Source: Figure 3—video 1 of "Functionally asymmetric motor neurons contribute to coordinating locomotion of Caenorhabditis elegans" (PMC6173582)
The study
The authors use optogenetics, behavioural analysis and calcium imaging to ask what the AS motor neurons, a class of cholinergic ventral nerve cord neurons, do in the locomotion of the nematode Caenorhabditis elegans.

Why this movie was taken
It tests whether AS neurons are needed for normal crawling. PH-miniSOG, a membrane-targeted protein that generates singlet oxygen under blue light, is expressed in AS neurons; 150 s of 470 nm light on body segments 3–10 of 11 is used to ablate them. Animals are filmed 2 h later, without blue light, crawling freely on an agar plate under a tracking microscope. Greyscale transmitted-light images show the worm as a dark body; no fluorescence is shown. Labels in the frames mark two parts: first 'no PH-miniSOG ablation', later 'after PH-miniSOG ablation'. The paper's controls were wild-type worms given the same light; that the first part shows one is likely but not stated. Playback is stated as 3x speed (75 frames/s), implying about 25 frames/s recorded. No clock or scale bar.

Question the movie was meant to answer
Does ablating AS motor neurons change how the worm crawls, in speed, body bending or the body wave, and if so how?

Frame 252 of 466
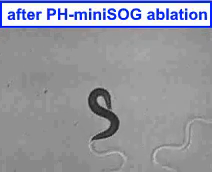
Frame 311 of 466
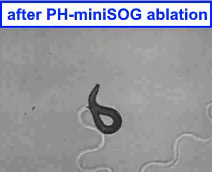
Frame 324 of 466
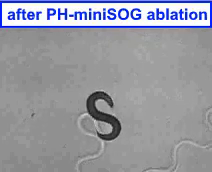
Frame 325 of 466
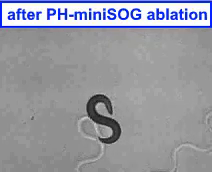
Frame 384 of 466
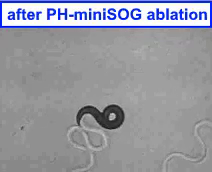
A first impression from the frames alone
Closed loops form on both sides although the lost neurons excite only dorsal muscle. Seen: the front crosses the body one way (252-266), then the opposite way (280-311), and later coils into a ring (359-412). Established: AS neurons excite dorsal muscle and contact VD neurons, with no ventral twin. Loss of direct dorsal drive alone should not deepen both bends. Inference: AS loss may delay the end of bends on both sides, or other neurons such as B cells may over-compensate. This goes beyond a simple loss of dorsal force.

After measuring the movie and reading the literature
Worm lacking AS neurons loops to both sides
In this one movie, a worm whose dorsal-only AS motor neurons were targeted for destruction bends about twice as deeply as the single comparison worm, to both sides, closing loops in both directions while a head-to-tail wave mostly keeps carrying it forward.

What could not be tested comes first: there is one ablated worm, one control, no dorsal or ventral mark, no unlit sibling and no activity recording during crawling.

AS motor neurons excite dorsal muscle and the VD neurons that relax ventral muscle, so their loss should at first sight weaken dorsal bends and free ventral ones. The first reader noticed that the AS-targeted worm loops both ways. That is correct: there are three closures, one on one side and two, including the ring, on the other. The agar keeps the trail, so this is not a display effect.

A midline fitted through the overlaps shows that 6 of 6 complete mid-body bends before the ring, three on each side, are deeper than all 7 control bends. Mean curvature doubles, from 3.87 to 7.63 radians per body length, alike on both sides in 260 fitted frames. The same measure detects the one-sided coil of an AS::ACR1 worm. Some results lean the other way: the 40 omitted ring frames all bend to one side, and after the ring that side stays deeper. Deepening on both sides is seen; exact equality is not shown.

The excess is largest at mid-body, where control bends fade and these do not. This favours a trunk effect over deep head bends alone. The idea that bends end late is only weakly supported: of two closures that could be timed, one lasted longer and the other was simply more curved. General slowing would look alike. B-cell compensation is untested. Outside the ring the wave travels smoothly and forward, which is less irregular than the paper's text suggests.

The paper reports slower crawling and larger unsigned angles, and its kymograph shows strong bands of both signs with unexplained blanks. I found no signed comparison after ablation and no loop count. Its imaging of immobilised worms found dorsal muscle calcium below ventral, which does not by itself predict deep bends on both sides. Loss of GABA motor neurons is described as lowering forward amplitude, so missing VD drive alone is a poor answer. Removing RME neurons deepens head bends, so a neuron class that limits bend depth is a known kind of thing.

This pair is extreme, 34 against 19 degrees, where the published means are 25.6 and 23.3, and other unc-17 cells may be damaged. The decisive test is signed curvature, with loop frames kept, in many vulva-marked ablated worms and unlit siblings.

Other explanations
1. Loss of dorsal drive plus ventral disinhibition only. Predicts ventral bias, as in immobilised muscle imaging (Fig. 3A VII) and consistent with the one-sided ACR1 coil (side unlabelled). Against: three of six mid-body bends are on each side and all are deep. For: some one-sidedness in the ring and after it, on an unknown side. About 0.1.
2. Animal or strain difference. Different worms (mask about 870 vs 680 px, camera scale unknown), wild-type control, and an extreme pair: mean 3-point angle 34.1 vs 18.8 deg, against published 25.6 vs 23.3. For: clips chosen as examples. Against: direction agrees with group data. About 0.2.
3. Damage to other cholinergic cells. punc-17 driver with only A/B/VC cells suppressed; the paper notes effects outside the cord for the HisCl version; segments 3-10 lit (checks for Methods passages, mainly 37; also 4). For: head bends are deeper too. Against: greatest excess at mid-body. About 0.15.
4. Omega turns or local search. Against: deep alternating bends on both sides precede the first closure. The ring may still be an omega-like turn. About 0.05.
5. Tracking or display artefact: excluded, the agar trail shows the first loops.

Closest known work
Nearest: PMC6173582 (source, opened): same experiment and deeper unsigned bending. Left as new: only that, in one worm, the deepening is on both sides, greatest at mid-body, and closes loops both ways.
PMC4854516 (opened, passages): killing RMED/V neurons increases head-bend amplitude; same kind of effect, different cells, head only.
PMC7986531 (opened, passages): cites that laser loss of GABA motor neurons leaves forward crawling with decreased amplitude; opposite sign, so missing VD drive alone is a poor answer.
PMC8560089 (opened, passages): proprioceptive switching threshold; a raised threshold could deepen both sides (inference). No AS experiment in passages read.
Seven searches found no other paper on signed bending after AS ablation; they match words in titles and abstracts of open papers only.

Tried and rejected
Forward tracking lost the head in the second loop and after the ring; backward fits used instead, frames 373-412 dropped. Control path speed from background registration (0.008 body lengths/frame) disagrees with its wave lag and with the ablated value (0.009-0.015), which would make the ablated worm faster, against the paper; registration was judged unreliable in the nearly featureless control background, and no speed comparison is claimed. Later HisCl fits failed, residual over 200. Blank stretches of Fig. 3A IV did not match this movie's loops in time by eye. First tracking runs timed out or were coarser. An earlier draft said loop bends last longer in general; recounting a check shows 1 of 2 timed closures, so it was narrowed.

